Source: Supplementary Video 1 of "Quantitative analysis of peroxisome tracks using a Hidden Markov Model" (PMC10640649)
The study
The authors film peroxisomes in living human HEK 293 cells, track them individually and analyse how they move. They compare three conditions: control cells, cells treated with Nocodazole (a drug that disrupts microtubules), and cells lacking the peroxisomal membrane protein PEX14.

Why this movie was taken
It is most likely the example of the control condition, wild-type HEK 293 cells given only the solvent DMSO. The caption does not name the condition; this is inferred from file order and the text. Cells express eGFP-PEX26, a peroxisomal membrane protein that marks peroxisomes, shown here in greyscale. Single panel, two-dimensional spinning-disc confocal imaging with a 63x objective. The paper states 5-min recordings at 10 frames per second (90 ms exposure); there is no clock or scale bar in the frames, and many frames of the file are repeats, so its playback timing is uncertain.

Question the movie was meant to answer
How do individual peroxisomes move in the cell over time, and do they all move in the same way?

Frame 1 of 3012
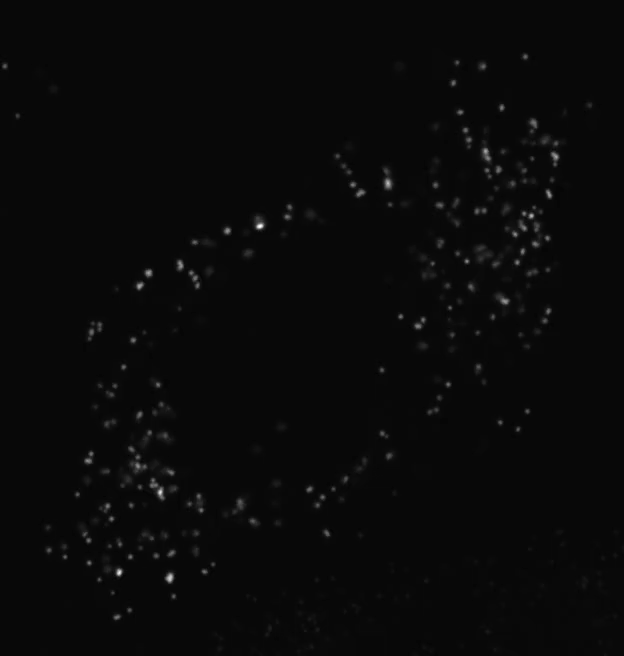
This cell carries a population of peroxisomes, small single-membrane organelles that break down very-long-chain fatty acids and handle hydrogen peroxide. eGFP-PEX26 sits in their membrane, where native PEX26 anchors the PEX1-PEX6 ATPase that recycles import receptors, so each spot reports a peroxisome whether or not it moves. In other mammalian cells, most peroxisomes jiggle locally, held by crowding and by tethers to the ER, while a minority make fast runs along microtubules, driven by kinesin or dynein. PEX14, besides its role in protein import, can bind tubulin, hence the comparison with PEX14-deficient and Nocodazole-treated cells. This movie, probably the solvent control, asks how individual organelles divide their time between these behaviours.

At the start, peroxisomes are numerous, mostly separate and punctate, with no general collapse into one clump. They crowd the cytoplasm at two opposite ends of the cell and form a sparse rim around a large empty oval, almost certainly the nucleus. Several line up in short rows beside it, which could reflect a shared microtubule or a dividing, beaded peroxisome. Brighter, larger spots may be touching organelles; the blurred ones lie out of focus. Dim puncta beyond the lower end probably belong to a weakly expressing neighbour. Motion cannot yet be judged.

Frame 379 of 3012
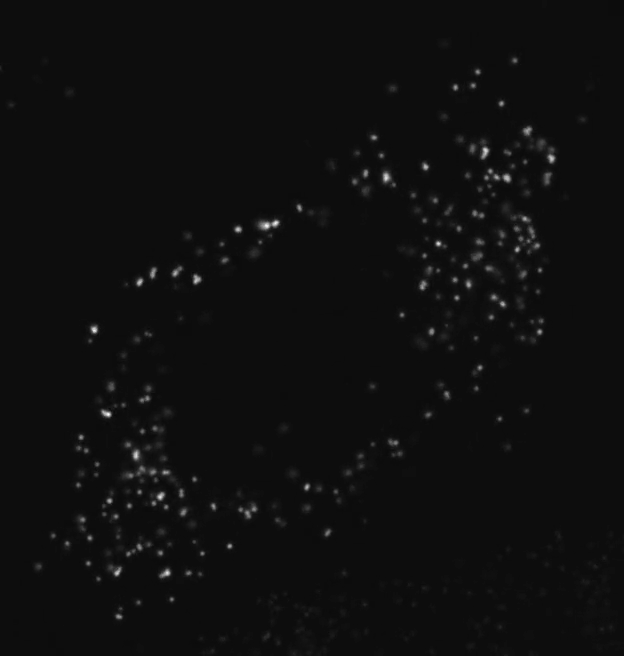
Most peroxisomes are staying in their own neighbourhood while a few make long, straight runs, so the population is not behaving uniformly. Early on, a peroxisome that comes into focus near the cell's upper edge travels about fifteen of its own widths inward within some 36 frames, stopping beside another on the nuclear side of the upper dense group. Near the end, one in the lower group moves about seven widths toward the nucleus. Sustained straight travel past stationary neighbours fits motor transport along microtubules, though neither is labelled. In other mammalian cells, short-range movement makes up 85-95% of peroxisome motion (PMC6284566).

The two dense groups and the nuclear rim persist, and the bright organelle or cluster above the nucleus holds its place. The row of puncta next to it bends, changes its spacing and breaks into a loose group, as does a similar row in the nearby dense region. This makes one beaded organelle less likely than separate peroxisomes, though fission is not excluded. The staying organelles are probably confined by crowding and by ER or cytoskeletal tethers. Puncta that brighten or fade are mostly changing focus.

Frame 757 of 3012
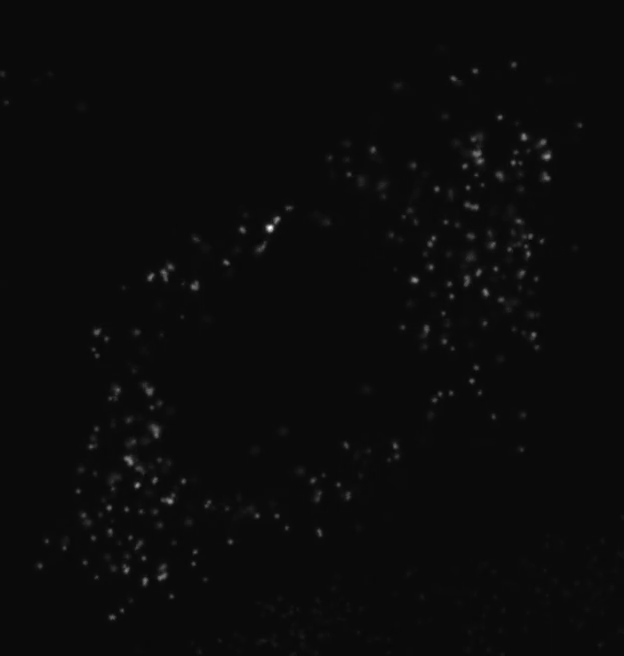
The peroxisomes keep trading places locally, yet one now leaves its neighbourhood in a directed run. From the lower dense group, a bright peroxisome separates from its neighbours and travels about twelve of its own widths along a smooth path to the cell's lower tip, within some 60 frames, while puncta beside the path stay put. That fits outward motor transport on a microtubule better than diffusion or flow; the motor is not labelled.

Elsewhere both dense groups and the nuclear rim keep their territories. On the upper nuclear flank, several spaced peroxisomes draw into a tighter cluster while the one nearest them barely moves. Nearby, the brightest body stays anchored as its neighbour separates from it and swings round, forming a short line with a third. Further toward the lower group, a bright spot with one faint companion gives way to about four small puncta, probably touching organelles parting or coming into focus; fission is possible but unproven.

The cell-wide dimming at the end affects background too and mostly reflects each frame's display contrast, so it is not peroxisome loss.

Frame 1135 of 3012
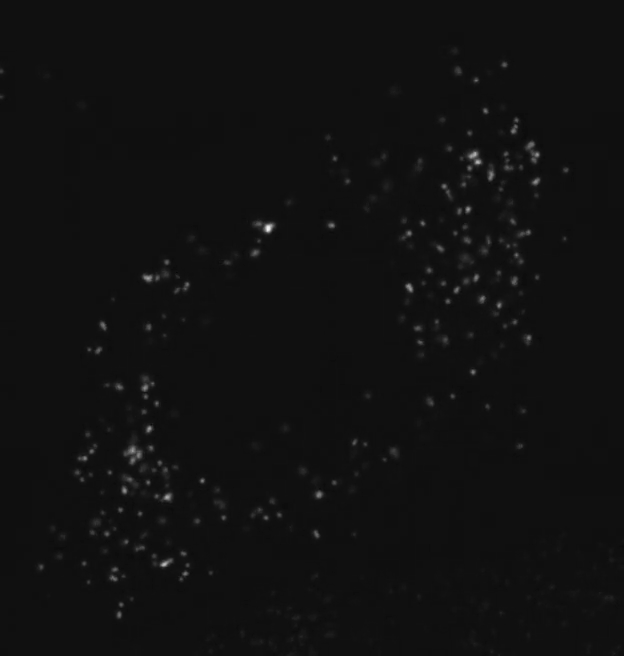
Several peroxisomes now make directed runs while most reshuffle locally. In the lower group, one travels about eight of its own widths toward the cell's lower tip, touches a neighbour there, then turns and moves back along much the same path. Back-and-forth travel on one line is what opposing kinesin and dynein on a microtubule would give, though neither is labelled. At the outer edge of the upper group, another waits, runs about nine widths along the margin and stops. Two more in the lower group move seven to nine widths, one inward and one outward.

Contact between staying organelles remains reversible. The brightest body above the nucleus stays anchored while its companions change sides. In the lower dense group, several puncta gather into a compact bright spot, which then loosens. Touching or overlapping organelles explain this more simply than fusion followed by fission.

The upper dense group also drifts slightly inward as a whole, by about one peroxisome width, while the lower group does not. That tempers my earlier argument against whole-cell drift: some local displacement is shared. A blurred peroxisome above the nucleus sharpens nearly in place, probably by moving in depth.

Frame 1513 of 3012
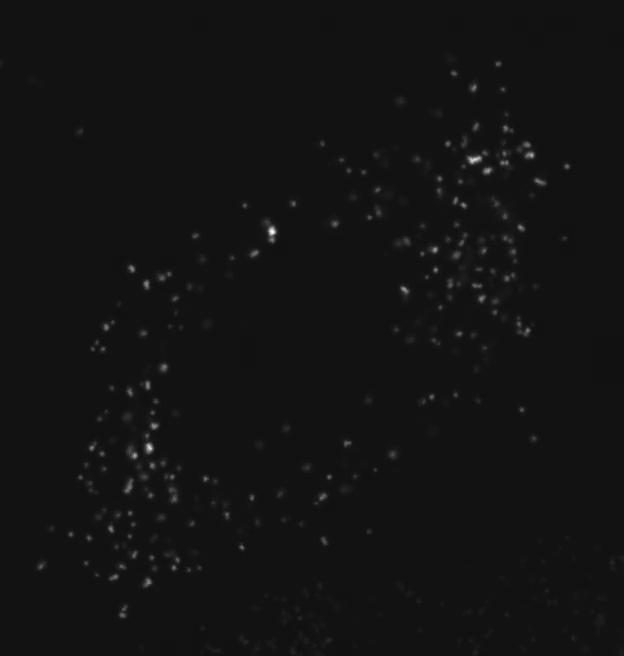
Peroxisomes continue to form and break small contacts while mostly keeping their territories. Between the nucleus and the upper dense group, blurred organelles sharpen into a compact cluster, which becomes a short rod and then gives way to faint, separate puncta. That could be an elongated peroxisome dividing, but separate organelles meeting, aligning and parting across the focal plane explain it at least as well. The tight cluster on the upper nuclear flank has also opened into spaced puncta, reversing its earlier gathering.

Other associations last longer. The brightest body stays nearly fixed while its companions rearrange around it, ending with one on its lower side, and the brightest cluster in the upper dense group repeatedly changes shape and orientation without dispersing. Both are probably held locally by tethers or crowding while still free to pivot.

Peripheral peroxisomes mostly stay put, but not all. One beyond the lower group slides outward by about four of its own widths and comes partly back. Late on, another at the cell's upper end breaks from its neighbours and moves about five widths outward in a straight line, probably a short motor-driven run.

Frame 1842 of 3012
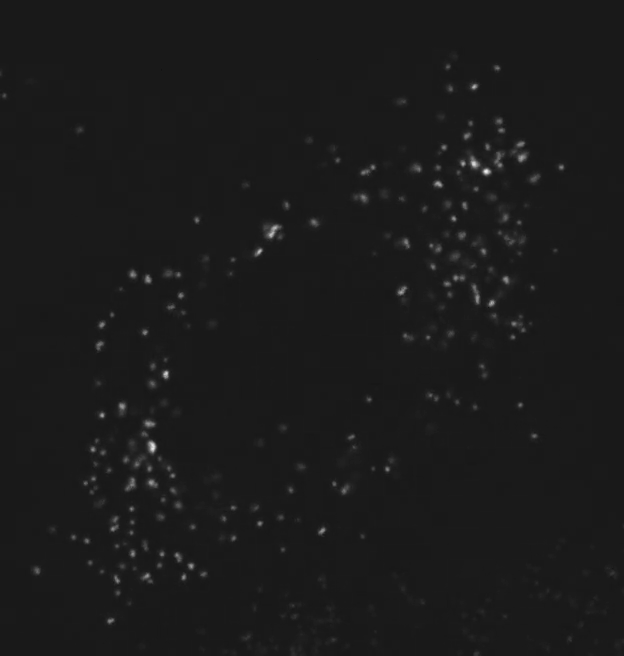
Some of the brightest bodies now prove to be groups of peroxisomes. The anchored body above the nucleus opens from a compact spot into a branched shape, then into a loose cluster with several distinct parts, all without leaving its site. That makes one oversized organelle unlikely and favours several peroxisomes sharing a local tether or trapped together. The bright cluster in the upper dense group likewise loosens into separate lobes, and a compact spot on its nuclear side becomes a close pair. Parting of neighbours explains these changes most simply; fission remains possible.

Lower in that same dense group, a slender line appears midway through the interval and persists to the end. It could be an elongated peroxisome, perhaps before division, or several lined up along a microtubule or ER strand; its slight beading does not separate these. It stays near where it appeared, so alignment here is not evidence of transport.

Transport probably shows at the cell's upper tip instead, where one peroxisome runs, pauses for about 36 frames, then resumes in the same direction, covering about ten of its own widths. The cell-wide distribution is unchanged.

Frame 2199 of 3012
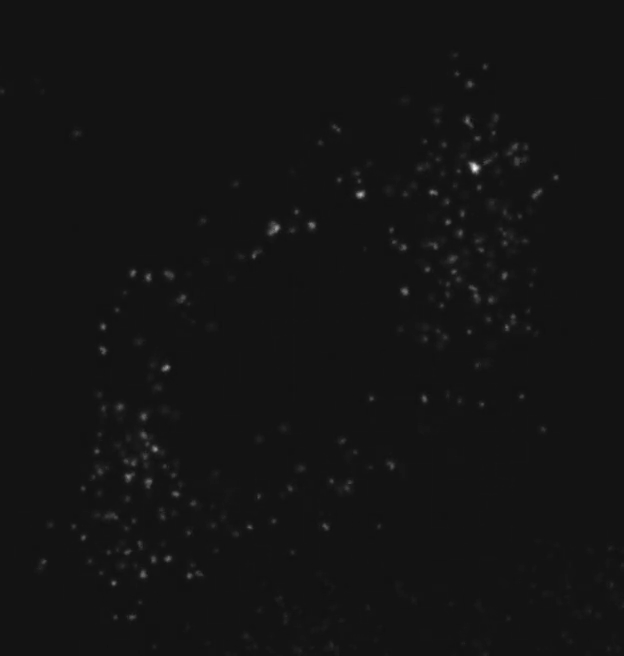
Peroxisome groups are reorganising in place, gathering as readily as they part. In the upper dense group, two bright bodies stay separate at first, then align into a rod and finally form one compact bright spot. Neighbours drawing together, or a rod tilting along the viewing axis, explain this without fusion. The anchored cluster above the nucleus also tightens again, while the brightest body of the lower group gives way to several smaller puncta.

The slender line holds its shape for most of the interval, then bends and breaks into a short, uneven row. Its persistence makes a single elongated peroxisome more plausible than a chance alignment, and its break-up could be fission, though bending out of focus would look similar. At the outer edge of the upper group, a short rod swings to a new orientation, probably pivoting about a tether.

Three peroxisomes on the upper nuclear flank barely move meanwhile, so mobility differs sharply within one cell. No sustained microtubule run can be identified.

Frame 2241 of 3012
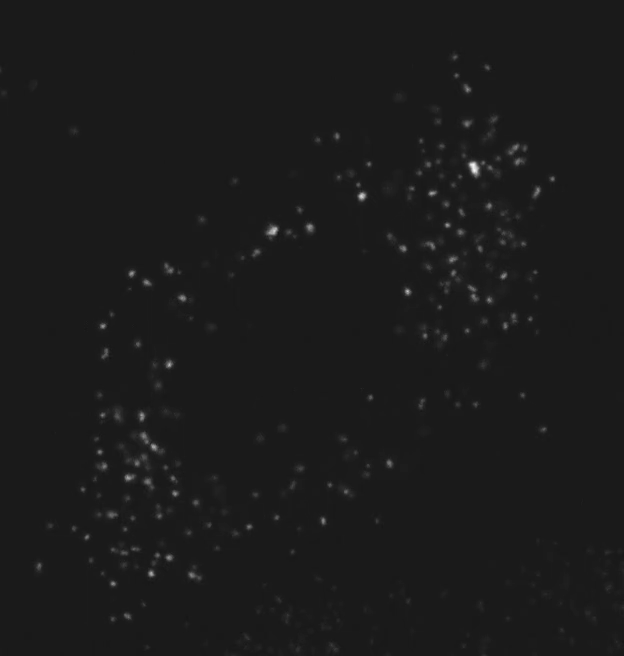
Closely spaced views now let most peroxisomes be matched one to one, and most only jiggle within about their own width. Three lined up by the lower nuclear-side edge of the upper dense group, and the bright organelle below them, hardly move, which strengthens the case for local confinement. One small peroxisome near that group's outer lower corner is an exception: it creeps steadily toward the cell's upper end by about four of its own widths, which is directional but short.

The brightest body of the upper group starts with a faint, slender extension reaching outward. The extension shortens, then gives way to separate small puncta as the body itself lengthens in another direction. A peroxisome may have withdrawn a thin tubule, or a row of small neighbours may have dispersed while the clustered organelles pivoted; its faint beading favours the second.

At that group's outer edge, the short rod swings steeper without leaving its site, as if held at one point. The modest overall brightening affects background too, so it does not indicate more PEX26.

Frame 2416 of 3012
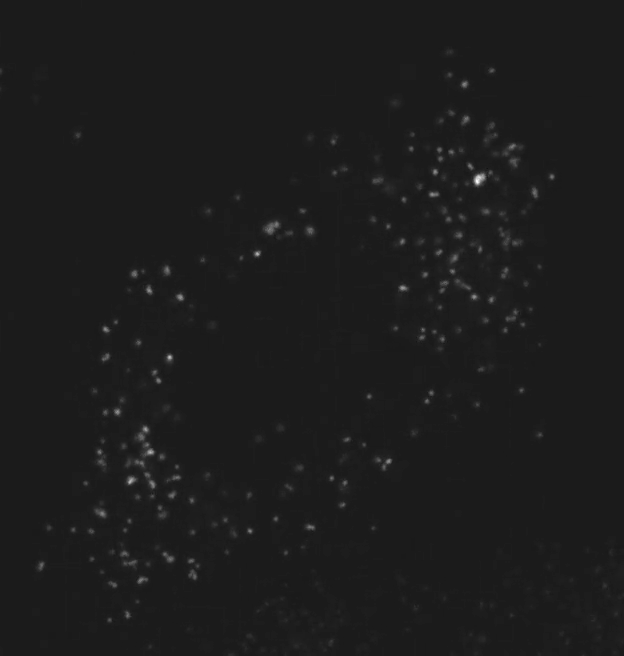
Peroxisomes remain confined but not rigidly fixed, and one bright body shows how a local group can loosen and drift. Between the nucleus and the upper dense group, it starts compact, lengthens into a short rod, curves, then dims into small puncta. Its remnants first shift away from the nucleus, then bend toward the dense group. This is probably a cluster unravelling while partly leaving focus. A tubulating, dividing peroxisome is possible, but the gradual, turning path does not look like a fast microtubule run.

The brightest body of the upper group passes through branched, oblique and upright shapes before becoming compact again, all near one site. The outer rod swings flat, then steep again, so its pivoting reverses, as expected of a loosely tethered organelle pushed by random cytoplasmic forces. The anchored cluster above the nucleus also loosens, and a spot on the lower nuclear flank opens into about three puncta. The cell-wide distribution is unchanged.

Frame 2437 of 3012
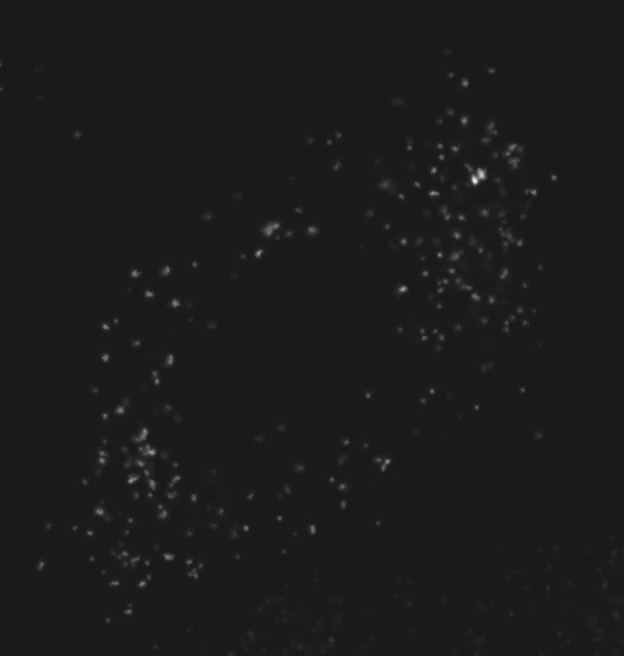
Within the same brief window, peroxisomes that sit close together pivot and separate while their surroundings hardly rearrange, so most of the motion is still local. The brightest body of the upper group starts compact, splits early into two lobes and then keeps that paired form. At least two touching organelles probably lie at this site, and a tilt into the focal plane could reveal them without any fission.

Above the nucleus, a side-by-side pair turns progressively until the two nearly touch one above the other. At the upper group's outer edge, the short rod swings from steep through oblique to flat, ending as two beads. That favours two linked or adjacent peroxisomes, though a constricting single one remains possible. Within the dense group, the slender line becomes more distinctly beaded without leaving its place.

On the upper nuclear flank, one small peroxisome creeps toward the lower group by only about two of its own widths. That is directional, but too short to establish motor transport over drift.

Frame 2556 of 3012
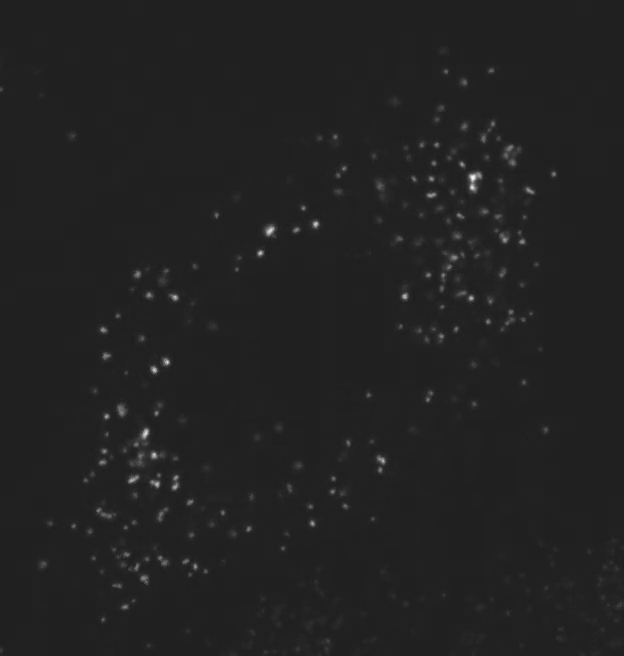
Peroxisomes in contact keep turning around one another without dispersing, so local groups outlast any one arrangement. The brightest body of the upper group keeps its oblique paired form briefly, stacks upright with a companion at its side, then ends as a compact three-lobed cluster. At least three peroxisomes therefore probably share this site, one more than I could infer before. The outer rod swings steep, flat, steep and then oblique, reversing more than once. This fits random cytoplasmic pushing against a tether better than steady motor pulling.

On the lower nuclear flank, by contrast, one peroxisome switches states: it sits still, runs about six of its own widths toward the upper group within some 24 frames, then sits still again. Abrupt starting and stopping on a straight path suggests a brief motor engagement.

Within the dense group, the slender line gives way to separate puncta while a steeper row of small puncta becomes distinct beside it. Such quick realignment favours neighbouring organelles, although fission remains possible. In the lower group, several puncta gather into a bright spot midway and then partly loosen.

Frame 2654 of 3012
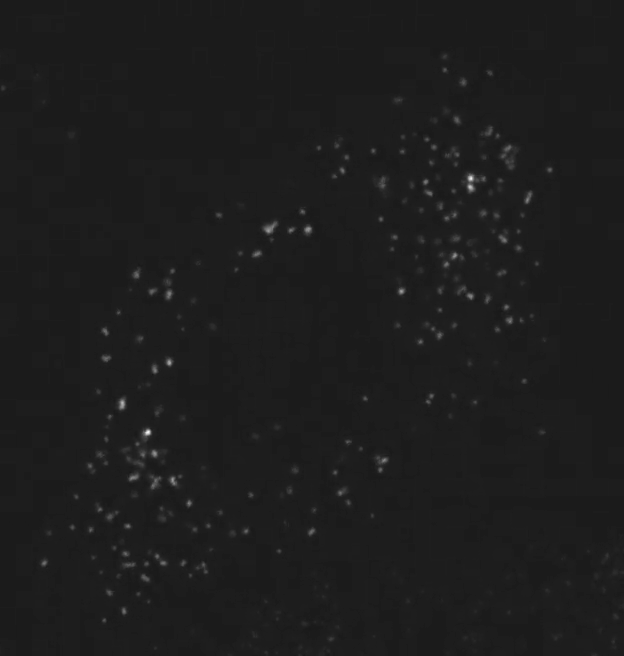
The peroxisomes keep rearranging within local groups, but one cluster now holds its form. The brightest body of the upper group stays a stacked pair with a third lobe at its side throughout, strengthening the case for at least three organelles held together by contacts or a shared tether. The outer rod, by contrast, swings from oblique to flat, then to steep, and remains steep, so pivoting continues close by.

Within the dense group, the steep row of small puncta disperses by mid-interval, which suggests chance alignment of neighbours rather than a stable tubule. Between this group and the nucleus, a few small peroxisomes pass through a compact knot and a short row before opening into a loose arc.

At the upper edge of the lower group, a blurred peroxisome sharpens and brightens sharply midway, then dims and lengthens near the same site. Movement through the focal plane, or overlap with a neighbour, explains this better than a surge of PEX26. No sustained run like the earlier ones appears in this interval, which shows how intermittent such transport is.

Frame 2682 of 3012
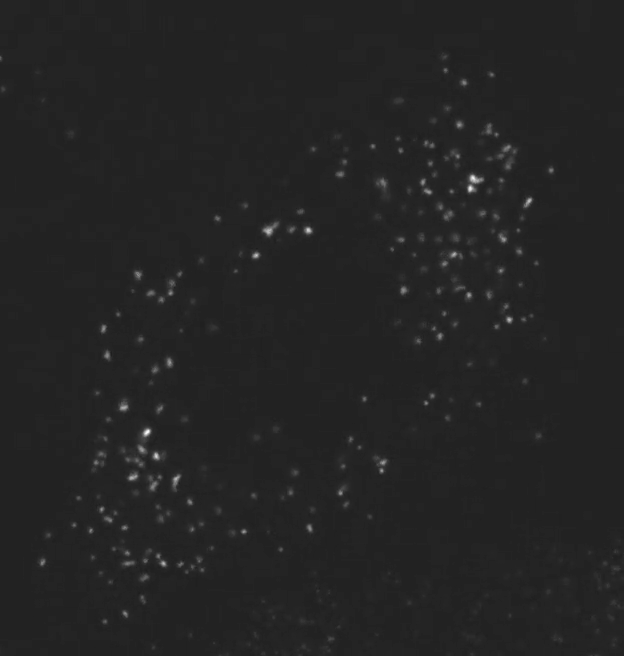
The peroxisomes of the lower group are turning and loosening at their own sites, so contact sites here, as in the upper group, allow rotation without letting organelles leave. The brightest one at that group's upper edge stays put but lengthens obliquely by mid-interval and keeps that shape, probably two touching peroxisomes now lying side by side in focus. Below it, on the nuclear side, a lobed body swings over in steps into a steep rod, while just above the group a compact upright spot spreads into a wider, uneven cluster. Neighbouring puncta hold station throughout, so these are local movements rather than shared drift.

In the upper group, the three-lobed body keeps its site and parts but ends more angular, and the outer rod remains steep to oblique. The blurred organelle toward the nucleus gains a faint tail late on, perhaps a tubule or an out-of-focus neighbour. Fission is not needed to explain any of this, and again no sustained microtubule run appears.

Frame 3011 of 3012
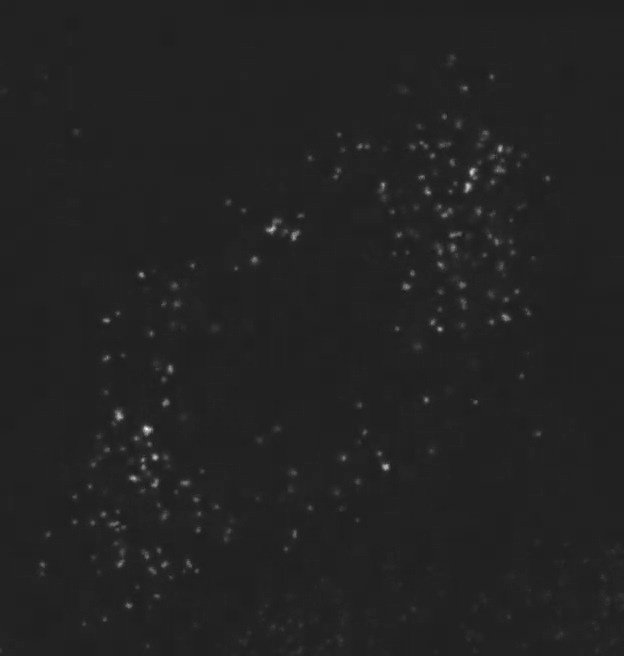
Peroxisome associations stay local and reversible, and directed runs resume among them. A peroxisome from the lower group travels about eight of its own widths toward the cell's lower tip within some 60 frames, along much the same route as earlier outward runs. Later another moves steadily outward near that tip by about seven widths. Reuse of one route fits a lasting microtubule track, though none is labelled.

The three-lobed body of the upper group regroups, then stretches obliquely and finishes as two bright bodies with a narrow gap, so the contacts or tether I credited with holding it together allow slow parting. Above the nucleus the reverse happens: a bright peroxisome edges gradually toward the anchored cluster, nearly halving the gap. The slow approach suggests diffusion, ER drift or a weak pull rather than a fast motor run. On the lower nuclear flank, a loose trio likewise gathers into one bright spot. The outer rod fades around mid-interval, probably by leaving focus or coming apart.

Both dense groups and the nuclear rim persist to the end. Individual mobility thus differs clearly: confinement predominates, broken by occasional straight runs.

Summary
Peroxisomes in this HEK 293 cell, marked by membrane-bound eGFP-PEX26, form two dense groups at opposite ends of the nucleus, joined by a sparse rim. That layout lasts from frame 1 to 3011, so most movement is local: neighbours gather, part and turn around one another. The bright body above the nucleus opens into several parts near frame 1842, tightens by 2199 and is lobed again at 3011, all near one site. Another in the upper group shows three lobes from 2556 and ends as two bodies. At that group's outer edge, a rod reverses its swing between 2241 and 2556.

Against this background a few peroxisomes make straight runs of about five to fifteen of their own widths, for instance inward from the upper edge (frames 127-163), outward to the lower tip (505-571) and out and back there (1057-1123). These are probably motor-driven; crowding and ER tethers probably hold the rest, as loss of the tether protein ACBD5 increases peroxisome movement in human fibroblasts (PMC5294785). None of these is labelled here, and real times and distances are uncertain.

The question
Largely answered in kind: peroxisomes do not all move alike. Most jiggle within small territories, clearest in the closely spaced views ending at frames 2241 and 2437. Some pivot in place (2437, 2556), some drift slowly (one toward the anchored cluster by 3011), and a few run straight. Automated tracking finds about two dozen straight moves of four or more widths, with about 200 peroxisomes detected per frame. Single organelles switch state: one runs, pauses and resumes (1657-1735), and another rests, runs and rests (2497-2551). This fits the small microtubule-dependent fraction, about 5%, in control cells of another study (PMC5888202). Exact switching rates need tracking at full frame rate, and proof that microtubules or PEX14 matter needs the other conditions.

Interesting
First, a pair of blurred peroxisomes within the nuclear outline stays almost in place from frame 1 to 3011. They probably lie above or below the nucleus, trapped in thin cytoplasm or tethered to ER or nuclear envelope. I am fairly sure of the position, unsure of the cause; z-stacks with nuclear and ER markers would test it.

Second, runs to and from the cell's lower tip recur along much the same route (505-571, 1057-1123, 2773-2833), and one reverses on it. This could be a lasting microtubule bundle used in both directions. I am confident of the runs, less of a single shared track; a live tubulin marker would test this.

Third, the upper group drifts toward the nucleus throughout, by about six peroxisome widths in all, while the lower group hardly shifts. This may be one-sided retraction of the cell, perhaps from light stress. Confidence is high for the shift, low for the cause; a plasma-membrane marker and lower light dose would help.

